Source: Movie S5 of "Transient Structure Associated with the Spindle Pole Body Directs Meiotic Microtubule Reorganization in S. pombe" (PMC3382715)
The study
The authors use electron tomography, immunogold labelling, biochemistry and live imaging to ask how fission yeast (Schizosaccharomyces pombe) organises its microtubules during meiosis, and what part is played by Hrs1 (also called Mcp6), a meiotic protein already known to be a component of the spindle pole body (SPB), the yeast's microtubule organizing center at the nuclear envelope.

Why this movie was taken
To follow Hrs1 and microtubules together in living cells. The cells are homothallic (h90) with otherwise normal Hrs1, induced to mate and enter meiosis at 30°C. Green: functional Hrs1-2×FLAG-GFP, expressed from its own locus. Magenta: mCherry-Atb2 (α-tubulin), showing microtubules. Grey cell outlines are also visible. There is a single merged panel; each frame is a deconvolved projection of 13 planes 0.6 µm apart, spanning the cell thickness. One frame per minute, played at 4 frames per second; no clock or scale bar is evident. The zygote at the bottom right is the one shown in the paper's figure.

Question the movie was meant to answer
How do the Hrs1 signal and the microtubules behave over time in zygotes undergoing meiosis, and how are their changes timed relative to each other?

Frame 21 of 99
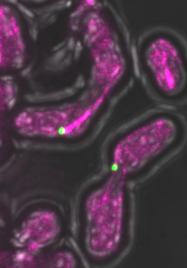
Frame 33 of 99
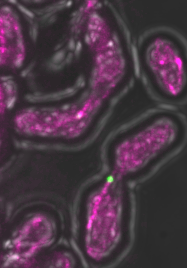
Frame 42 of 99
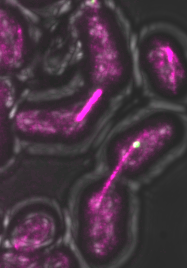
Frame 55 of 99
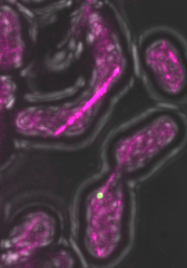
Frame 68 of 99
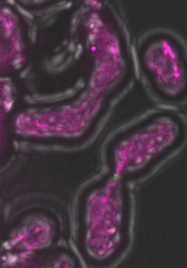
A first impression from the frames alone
The horsetail array thins long before Hrs1 leaves the SPB, and the interval differs greatly between zygotes. Seen: after about frame 20 the lower-right zygote mostly has thin or patchy bundles, yet its Hrs1 focus stays bright to about frame 62 and long strokes still occur (33-34, 55-57). In the bent zygote the bundle collapses around 23-26 and Hrs1 is gone by 33. Inference: the amount of Hrs1 at the SPB does not by itself set array strength. Hrs1 phosphorylation, loss of gamma-tubulin partners, plus-end regulators or bundlers could weaken the array first. Caveats: the Hrs1 display is saturated and mCherry may bleach, although later spindles are very bright.

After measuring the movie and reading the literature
Microtubules dip, but end-stage fading overlaps Hrs1 loss
In two fission yeast cells leaving meiotic prophase, the pole protein Hrs1 and the microtubules around it fade over overlapping periods of about 15–20 minutes, although in one of the two the microtubules lose proportionally more at first, and the long early thinning reported in the other cell is mainly a brief dip with recovery.

What this movie cannot test comes first: it has no unsaturated Hrs1, gamma-tubulin or phosphorylation marker, and only two zygotes can be measured. The one order test that could be run gave different answers in the two cells. 

During meiotic prophase, microtubules organised by Hrs1 sweep the nucleus back and forth; both array and Hrs1 vanish before the first spindle. The first reader proposed that the array thins long before Hrs1 goes, at very different intervals in two zygotes. 

In the lower-right zygote there is a dip. Bundle area falls from 224 to 83 pixels at frames 20-25 while estimated Hrs1 stays near 95% of its earlier value for every spot width tried. Bundles then recover to 158, with strokes continuing. Whether they remain lower depends on how bleaching is handled: 0.70 of early without an unbleached background, 0.98 with 20 grey levels of it. That background was assumed, so lasting thinning is neither shown nor excluded. The dip itself survives this correction, but covariation with the other zygote (0.43) means a focus effect is not excluded. 

The final fades overlap in 2 of 2 zygotes by broken-line timing. This is weaker than saying that they run in parallel. In the bent zygote, bundles were at 60% when Hrs1 was at 87%, and 45% when it was at 72%, so microtubules lost proportionally more. In the lower-right zygote the fractions agree within error (0.84 and 0.74, then 0.54 and 0.51). A microtubule lead is therefore seen in 1 of 2. It is minutes, not the roughly 40 minutes proposed. From the start of Hrs1 decline to loss takes about 20 and 15 minutes, so a great difference between zygotes is not supported by this measure. 

The source paper states that both signals weaken as movement ends. Figure 4A shows only the last 18 minutes of one zygote. Figure 5 uses phospho-mutants to argue that Hrs1 activity is controlled by more than amount and times microtubule disappearance to spindle formation, a different interval. Figure S3 has no such trace. What is left is a dip in one cell and a small divergence in the other, with no form of uncoupling seen in both. 

To settle it: unsaturated z-stacks of many zygotes aligned to Hrs1 loss, with a gamma-tubulin marker and a second tubulin colour, in wild type and the stabilised non-phosphorylatable mutant.

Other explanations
1. The array weakens ahead of Hrs1 loss, by minutes. For: BZ, 13-17 intervals do not overlap. Against: absent in LR; a thresholded bundle area can exaggerate loss, though capped mass gives the same ratios (0.61, 0.45). About 30%.
2. Lasting early thinning at constant Hrs1 (first reader). For: LR mid/early 0.70; early clipping would hide thinning. Against: disappears under a 20 grey-level unbleached background; rises in 20-57. About 15%.
3. Bleaching against an unbleached background. Can remove the lasting reduction (0.98), but not the dip, which stays at 0.64 of the later level. The size of that background was assumed, not measured. About 40% for the lasting part.
4. Focus/imaging for the dip. For: LR and BZ covary (Spearman 0.43, p = 0.025), left cell also low (56 to 33) in 18-22; the same effect could deepen the BZ fall. Against: LR vs vegetative cell -0.33 and left cell 0.19, not significant; the dip survives leaving out focus-outlier frames. Not excluded, about 25%.
5. Projection geometry and neck passage: range 30-483 px frame to frame; untested, about 40% as contributor.
6. Saturation hides an LR Hrs1 fall: flat for all widths tried; about 10%.
Rivals may act together, so figures do not sum to 100%.

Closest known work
Nearest: PMC3382715 (opened; source). Same: joint weakening at the end of movement, and the argument that phosphorylation as well as amount controls Hrs1. Left over: the LR dip with Hrs1 flat (1 of 2) and proportionally earlier bundle loss in BZ (1 of 2), neither plotted in the figures I viewed.
PMC5674143 (opened, passages): SPB settles before separation and cytoplasmic microtubules depolymerise before the spindle; no Hrs1 timing in the passages.
PMC4359684 (opened, passages): horsetail movement 121 ± 17 min in wild type, Mei4 terminates it; no Hrs1-array timing in the passages.
PMC1885245 (opened, passages): Mcp6/Hrs1 degraded before meiosis I segregation. The 2005 Hrs1 and Mcp6 papers were not opened.

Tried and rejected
Measures tried: summed filament mass, near-SPB mass, thresholded area (1.8-2.8x), capped mass, fixed-threshold area (258, 100, 132 for 1-19, 20-25, 26-53; not bleach-corrected), broken-line fits over several windows, four Hrs1 spot widths, three cytoplasm backgrounds.
Against my reading: BZ fractions diverge; LR threshold ratios of 0.60-0.77 exclude 1 at 2.0x and above without background allowance; LR microtubule break unstable (frame 5 if fitted from frame 1).
Against uncoupling: LR Hrs1 and microtubules correlate weakly before frame 53 (0.34, p = 0.014), perhaps through focus or motion; BZ Hrs1 area vs microtubules 0.78 over frames 1-33, inflated by shared trend.
Speed breaks are poorly determined (BZ 5-20 or 7-23.5; LR 23-60), so they cannot order movement against Hrs1.
Vegetative control unusable in frames 1-5. The blur metric did not flag frames 14, 22, 42, 49, left out on appearance/frame difference.

